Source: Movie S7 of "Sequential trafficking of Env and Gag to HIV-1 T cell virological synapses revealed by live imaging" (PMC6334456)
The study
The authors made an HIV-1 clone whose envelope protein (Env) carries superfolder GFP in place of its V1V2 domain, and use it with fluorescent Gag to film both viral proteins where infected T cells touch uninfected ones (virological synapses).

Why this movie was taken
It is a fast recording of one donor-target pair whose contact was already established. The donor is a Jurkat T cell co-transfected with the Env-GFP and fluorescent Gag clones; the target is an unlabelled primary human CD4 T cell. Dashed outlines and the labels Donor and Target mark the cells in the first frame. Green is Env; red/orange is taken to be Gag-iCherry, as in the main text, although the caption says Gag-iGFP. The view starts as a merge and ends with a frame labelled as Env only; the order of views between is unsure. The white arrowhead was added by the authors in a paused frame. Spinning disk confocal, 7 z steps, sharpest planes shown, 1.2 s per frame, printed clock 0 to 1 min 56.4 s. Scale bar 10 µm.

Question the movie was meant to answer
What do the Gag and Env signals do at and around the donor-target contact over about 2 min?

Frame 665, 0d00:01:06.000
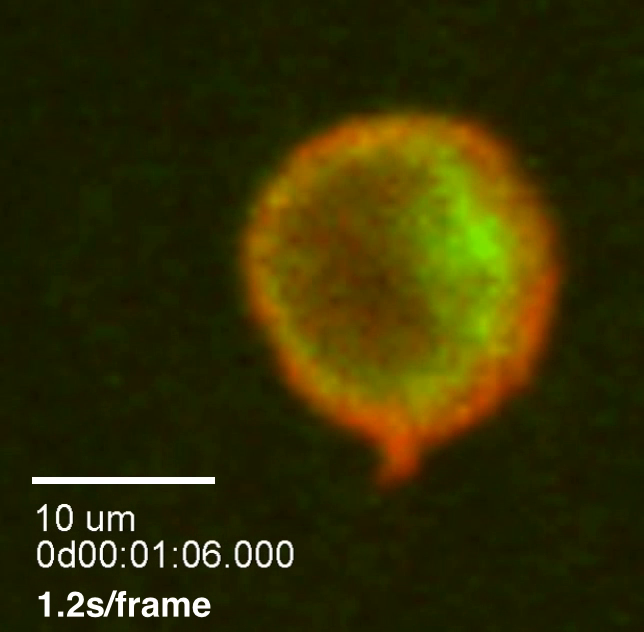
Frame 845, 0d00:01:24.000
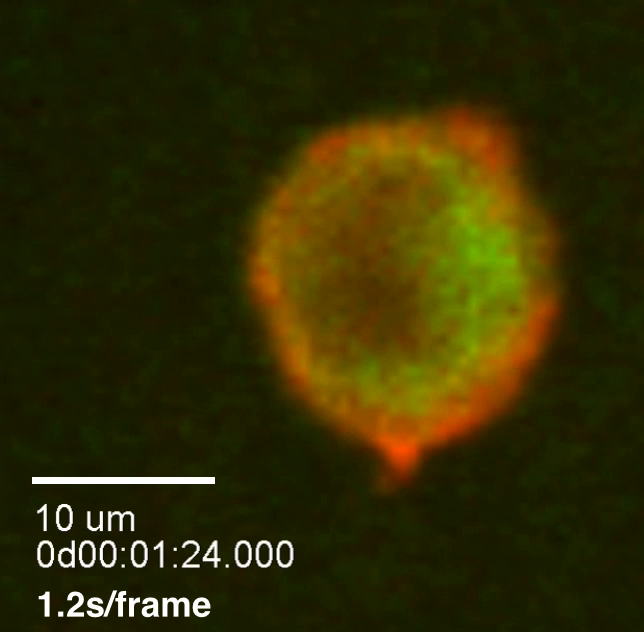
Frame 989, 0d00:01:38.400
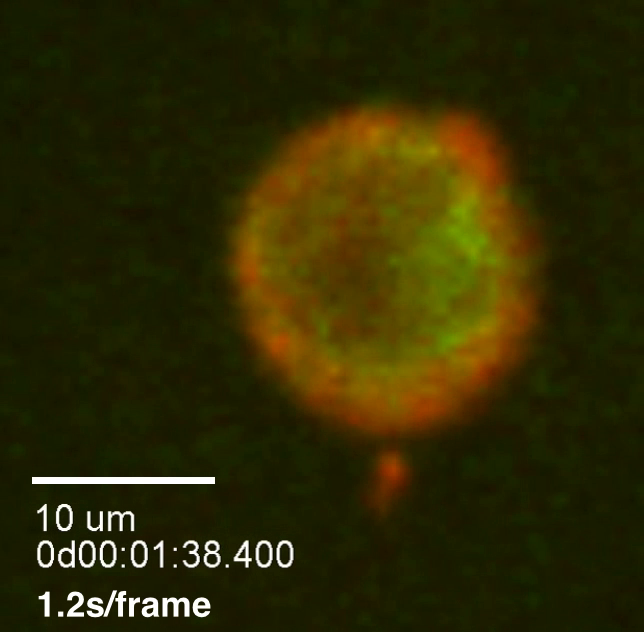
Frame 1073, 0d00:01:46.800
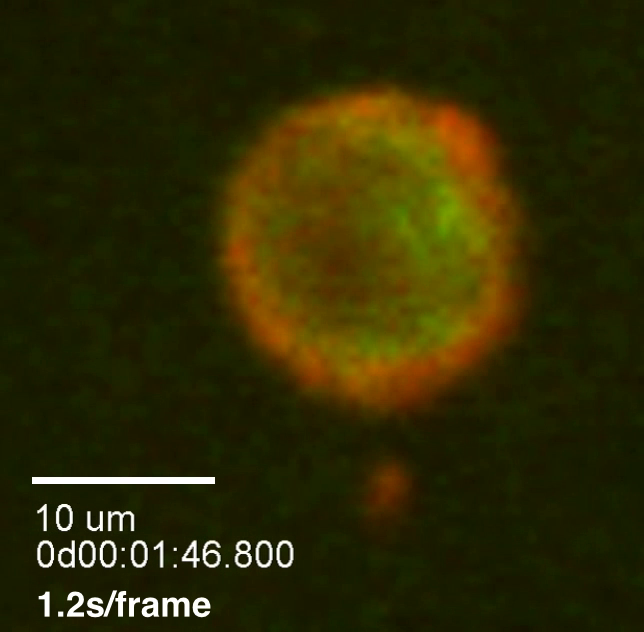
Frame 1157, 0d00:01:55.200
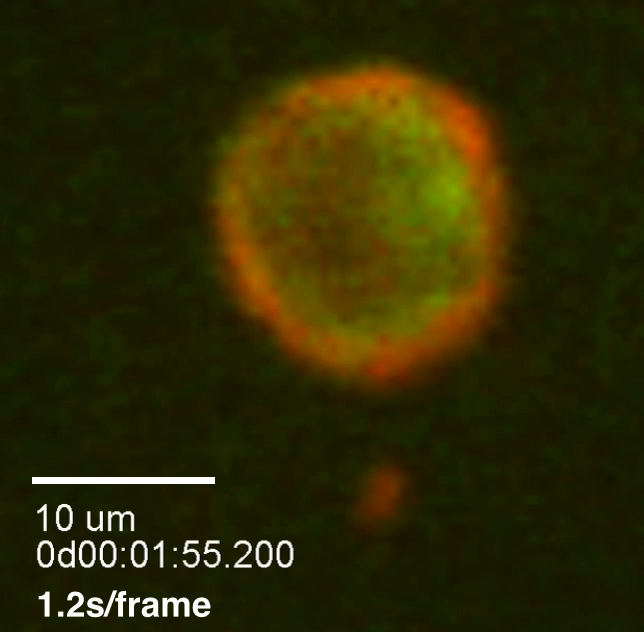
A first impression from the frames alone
The break falls on the donor side of the brightest Gag, not at the thin neck seen earlier. Seen: before the break Gag is brightest at the apex of the cone, with a fainter tail pointing outward. At 1:38.4 the shed body has a bright end facing the donor and a fainter outward tail, so the bright node appears to leave with the fragment. Known: an assembled Gag lattice can stiffen membrane. Inference: the membrane may have failed at the border between a stiff Gag-dense domain and softer donor membrane, which would hand the densest Gag to the target side. The opposite recoil of donor and body fits tearing under tension at least as well as ordinary budding of single virions.

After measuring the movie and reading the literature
Viral stalk parts behind its brightest Gag
In one filmed cell pair, the stalk between an HIV-producing T cell and its partner lost continuity on the infected cell's side of the brightest clump of viral Gag protein, so most of that clump left with the shed piece; what cut it was not tested.

What is missing comes first: no membrane label, no raw z-stack, no perturbation and one cell pair, so neither cutting of the membrane nor its cause is tested. What can be measured is where the Gag signal parts.

In Movie S7 (1 of 1 separation) the infected donor and its partner are joined by a Gag-rich stalk. At 1:36.0 there is one Gag peak at the cone tip. In the next raw frame a minimum appears on the donor side of that peak. It deepens from 73 to about 10 grey levels over the following frames while the peak stays whole and moves outward (pictures). After subtraction of the neighbouring donor rim, excess Gag inside the donor contour falls from 72-84 thousand units to nearly zero, and 68-90% of the earlier total is found at or in the body. The balance is rough: the body blurs, single frames scatter, and the node already dims before the gap. No pixels were clipped at the break, and smooth multi-frame motion with a preserved tail argues against a focus jump.

The first reader's contrast with the earlier thin neck does not hold. At 56-60 s a neck lay between donor rim and distal head at the same image position where the gap later opens. Head and node may be one object, but a possible plane change near 1:06 prevents following it.

As for cause, body and donor edge move apart by about 1.5 um each, slowing, after about 10 s of outward creep of the tail. That suits release of tension, though the whole donor starts to move at the same moment. Movie S6 cuts both ways: one strand loses signal just donor-side of a bright bead, although that bead may already have been free, while a Gag-bright plaque that leaves a Gag-poor zone behind it later rejoins the cell. A gap in Gag is thus not proof of cut membrane, although in S7 the body never returns. ESCRT cutting of ready particles, tearing of a thin neck and failure at a lattice border predict the same Gag pictures.

The paper reports rapid co-transfer and shows a detached punctum in Fig. 7, but what was read does not describe where the stalk parts. Capture of large Gag aggregates and stretched synapses are known, and friction-driven scission is a mechanistic precedent. This is a real, modest detail in one pair, and these data cannot decide its mechanism.

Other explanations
1. ESCRT-type scission of many budding or budded particles, then passive separation of a virion cluster: would also leave Gag on the far side of the gap. For: the source's own view ('coordinated assembly and budding of newly formed virus particles'). Against: coherent tail and abrupt opposite motion. Not excluded; about 0.27 alone, and may coexist with tension.
2. A Gag-poor membrane tether persists after 1:38 (apparent break). For: the S6 plaque that rejoined. Against: gap signal falls to background by about 1:42 and separation grows to the end. A thin tether cannot be excluded. About 0.15.
3. Plane switch or focus makes the gap. For: displayed planes were selected, the body blurs later, image change is raised at frame 976 (4.3). Against: tail shape kept and positions shift smoothly over several frames. About 0.03.
4. The bright node before the break is just head overlapping donor rim. Partly true of its brightness, but the donor-subtracted excess also leaves the donor contour.

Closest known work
Nearest opened: PMC6334456 (source): same event, reported as rapid Gag and Env co-transfer; break site not described in what was read.
PMC3185721 (review, opened in passages): capture of large Gag-containing aggregates by target cells on video (citing Hubner 2009), and nanotubes as possible 'stretched synapses' after separation. Same: aggregates move whole and contacts stretch. Differs: no profile of the break relative to the Gag peak in passages read.
PMC9587459 (opened in passages): transfer of Gag-iGFP clusters between Jurkat cells with CD63; no break-site analysis in passages read.
PMC5576516 (opened in passages): friction-driven scission of pulled, BAR-scaffolded tubes, said to apply in principle to any high-friction protein-membrane assembly; not Gag.
PMC2965768 (abstract only): Gag-rich uropods form contacts.
PMC2756521, tried from memory as Hubner 2009, is not in the open collection, so the original was not read.
Left as new: only the frame-by-frame position of the gap relative to the Gag peak, and the rough Gag balance, in one pair.

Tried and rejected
Thresholded segmentation cannot separate body from donor before 1:39.6, so profiles and donor-subtracted excess were used. The excess measure loses the stalk axis before about 28 s and after 1:44; those rows were not used. Growth of the node by Gag recruitment: not favoured, local excess stays flat while the peak rises. Saturation as cause of the gap: no clipped pixels from 1:33.6. Bleaching: cannot move a peak or open a local gap (inference). In S6 the automatic donor edge jumped onto the strand at frames 301-319; ignored. Corrected from the first draft: the body holds 68-90% of the excess, not 75-90%, and the S6 strand values are now those next to the bead.

